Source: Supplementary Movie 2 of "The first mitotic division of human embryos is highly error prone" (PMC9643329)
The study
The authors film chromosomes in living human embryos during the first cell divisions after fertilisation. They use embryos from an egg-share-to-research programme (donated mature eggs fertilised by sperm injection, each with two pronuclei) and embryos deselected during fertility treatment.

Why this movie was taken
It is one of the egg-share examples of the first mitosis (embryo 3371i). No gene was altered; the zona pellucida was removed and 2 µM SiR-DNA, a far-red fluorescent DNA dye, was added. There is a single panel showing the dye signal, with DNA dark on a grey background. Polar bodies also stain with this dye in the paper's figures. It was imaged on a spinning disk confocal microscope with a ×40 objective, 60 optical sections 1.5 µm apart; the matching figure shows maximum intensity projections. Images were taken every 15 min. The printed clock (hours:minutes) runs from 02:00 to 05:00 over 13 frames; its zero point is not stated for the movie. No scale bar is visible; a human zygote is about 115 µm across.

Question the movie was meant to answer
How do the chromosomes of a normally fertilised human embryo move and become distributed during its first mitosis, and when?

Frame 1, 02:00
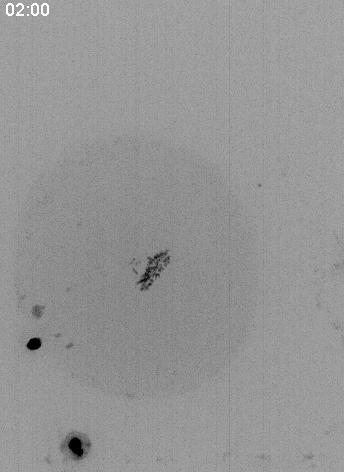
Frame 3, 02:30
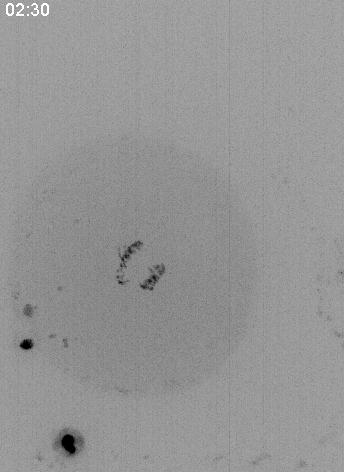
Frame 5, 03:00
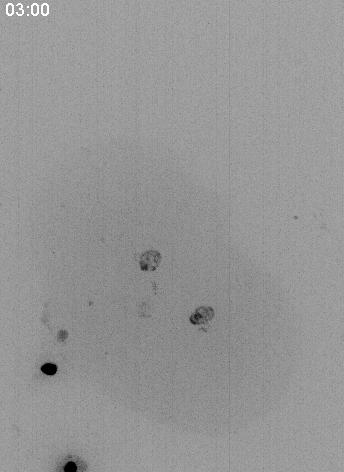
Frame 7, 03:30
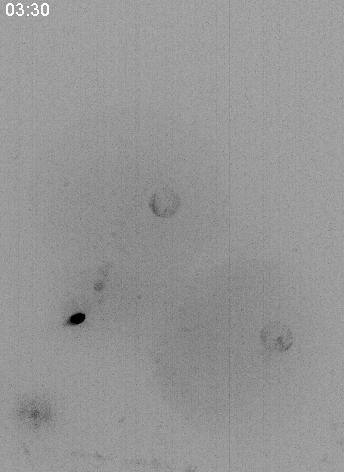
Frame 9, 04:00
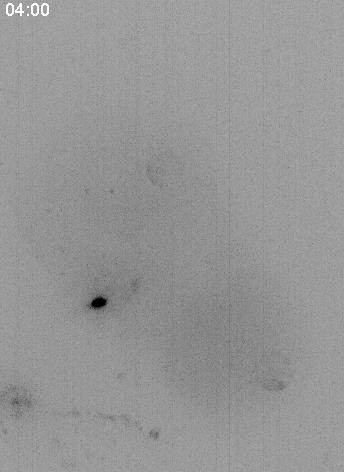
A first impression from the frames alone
Chromosomes part into three groups, with the small one off the division axis. At 02:30 the chromosomes form a rough triangle, and at 02:45 a cluster with about a tenth of the signal stands alone, about 16 and 18 µm from the main sets. A simple lagging chromosome should lie between the poles, but this group lies to the side. A third spindle pole could have collected it. Alternatively, a poorly attached edge of the plate was left behind, which its small displacement also allows. Multipolar division is already known in human zygotes, so the interest lies in the lateral position and slow movement.

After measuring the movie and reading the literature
Three-way chromosome split, already reported for this embryo
In this one normally fertilised human embryo the chromosomes really do part into two large groups and one small sideways group, but the paper already reports, arrows and counts this as a multipolar first division, and no movie here shows whether a third spindle pole caused it.

The test that would decide the cause, a spindle or pole label in this embryo, cannot be run on this movie. What follows concerns one embryo.

When a cell divides normally, its chromosomes leave the plate in two equal groups. Here they leave in three. At 02:30 and 02:45 a small third group stands 15 and 21 SD above the cytoplasm and carries about 12-13% of the chromosome signal, a figure that survives 400 changes of threshold and box. The first reader's observation is confirmed. Its distances become about 20 and 22 µm once the published scale bar is used.

'Slow movement' is half right. From 02:30 to 02:45 the group moved 3.2 µm away from the division axis, against 2.7 µm for each main set from the midpoint. By 03:00 only two faint patches remain. If both come from the group, one moved back toward the axis by 8.1 µm and the other outward by 5.5 µm, while the main sets each moved 8.5 µm. That speaks against a steady pull. Rotation of the embryo could contribute.

Was the group left behind, or drawn to a third pole? Fig. 1e shows the main sets in slices 27-43 and the small group in slices 17-22, which puts it about 24-27 µm off the axis and beyond the rim of the main sets. Lagging chromosomes in Movies 3, 7 and 8 lie between the main sets instead. A multipolar anaphase is therefore my best reading, at about 65%. The main rival, at about 30%, is that these chromosomes never aligned: off-plate signal was present at 02:00, and the paper's own plot gives this embryo only about 15 min of metaphase. A referee raised the same doubt.

The finding is not new. The paper names this embryo as its one multipolar case among twelve egg-share embryos, arrows all three masses and gives their depths. Of five other movies opened, one (Movie 9) has three or more masses and none has the same small lateral group. A later study with a tubulin dye saw three poles in a human two-pronuclear zygote and multipolar segregation in 5 of 31.

What remains new is only a set of measurements on one embryo: the share, distance and speed. The fate is open. A third nucleus scores no better than background, but by the last frame neither does one of the known nuclei, so its absence is not shown. The original stack and brightfield could settle where those chromosomes went.

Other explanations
(1) Chromosomes never aligned, left off the plate rather than pulled by a third pole: about 30%. For: off-plate signal at 02:00 and 02:15, arrowed in Fig. 1e; Fig. S1b gives this embryo about 120 min prometaphase and about 15 min metaphase; one 03:00 patch lies back toward the axis; a referee warned that misalignment is not always multipolarity. Against: early off-plate signal about 1,700 units versus 4,400-4,900 later, and it may instead be the strand beside the upper set; the group lies beyond the rim of the main sets and moves out with them at first. (2) Simple lagging chromosomes between the poles: about 3%; against, lateral and at a different depth. (3) A second, separate spindle, as shown in two 3PN embryos: about 2%; against, no pair of small masses at anaphase, though the two faint 03:00 patches are not explained. (4) Projection artefact, polar body or debris: under 1%; against, polar-body spots tracked separately and the group is chromosome-like in its own slices.

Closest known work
Nearest: the source paper PMC9643329 (opened): same embryo, same observation, same interpretation. Nearest independent: PMC11199590 (opened): live DNA and tubulin in human 2PN zygotes; a three-pole spindle with a Y-shaped plate segregates in a multipolar way; 5 of 31 first mitoses multipolar. Same: multipolar first mitosis in 2PN zygotes, there with poles seen. Differs: passages read describe no small lateral group. PMC5575028 (opened): tripolar mitoses in human embryos from time-lapse and single-cell genotypes; no chromosome imaging. PMC9528162 (opened): bovine multipolar zygotic division with private or extra spindles; other species, mostly polyspermic. PMC2719800 (abstract only): multipolar pole coalescence in cancer cells. Left as new: only measurements on one embryo (12-13% share, distance, speed).

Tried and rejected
First noise null was contaminated by nuclei and debris; replaced by a masked null. A check returned nothing. My first draft called the movement simply as fast as the main sets; extending it to 03:00 showed that this does not last. Third-nucleus search: the template finds both main nuclei at 03:15, 03:45, 04:30 and 04:45, but candidates at (181,225) at 04:45 and (164,227) at 05:00 score 4.4 and 6.0, within the 4-6 of background spots; the known upper nucleus itself scores only 5.2 at 05:00, so a faint third nucleus is neither shown nor excluded. A lobe near the polar body at 03:30-04:15 may be a polar body or a small third cell; no brightfield. Tracing the 02:00 off-plate signal to the third group is ambiguous. Slow drift is removed by measuring from the main-set midpoint; rotation is not.

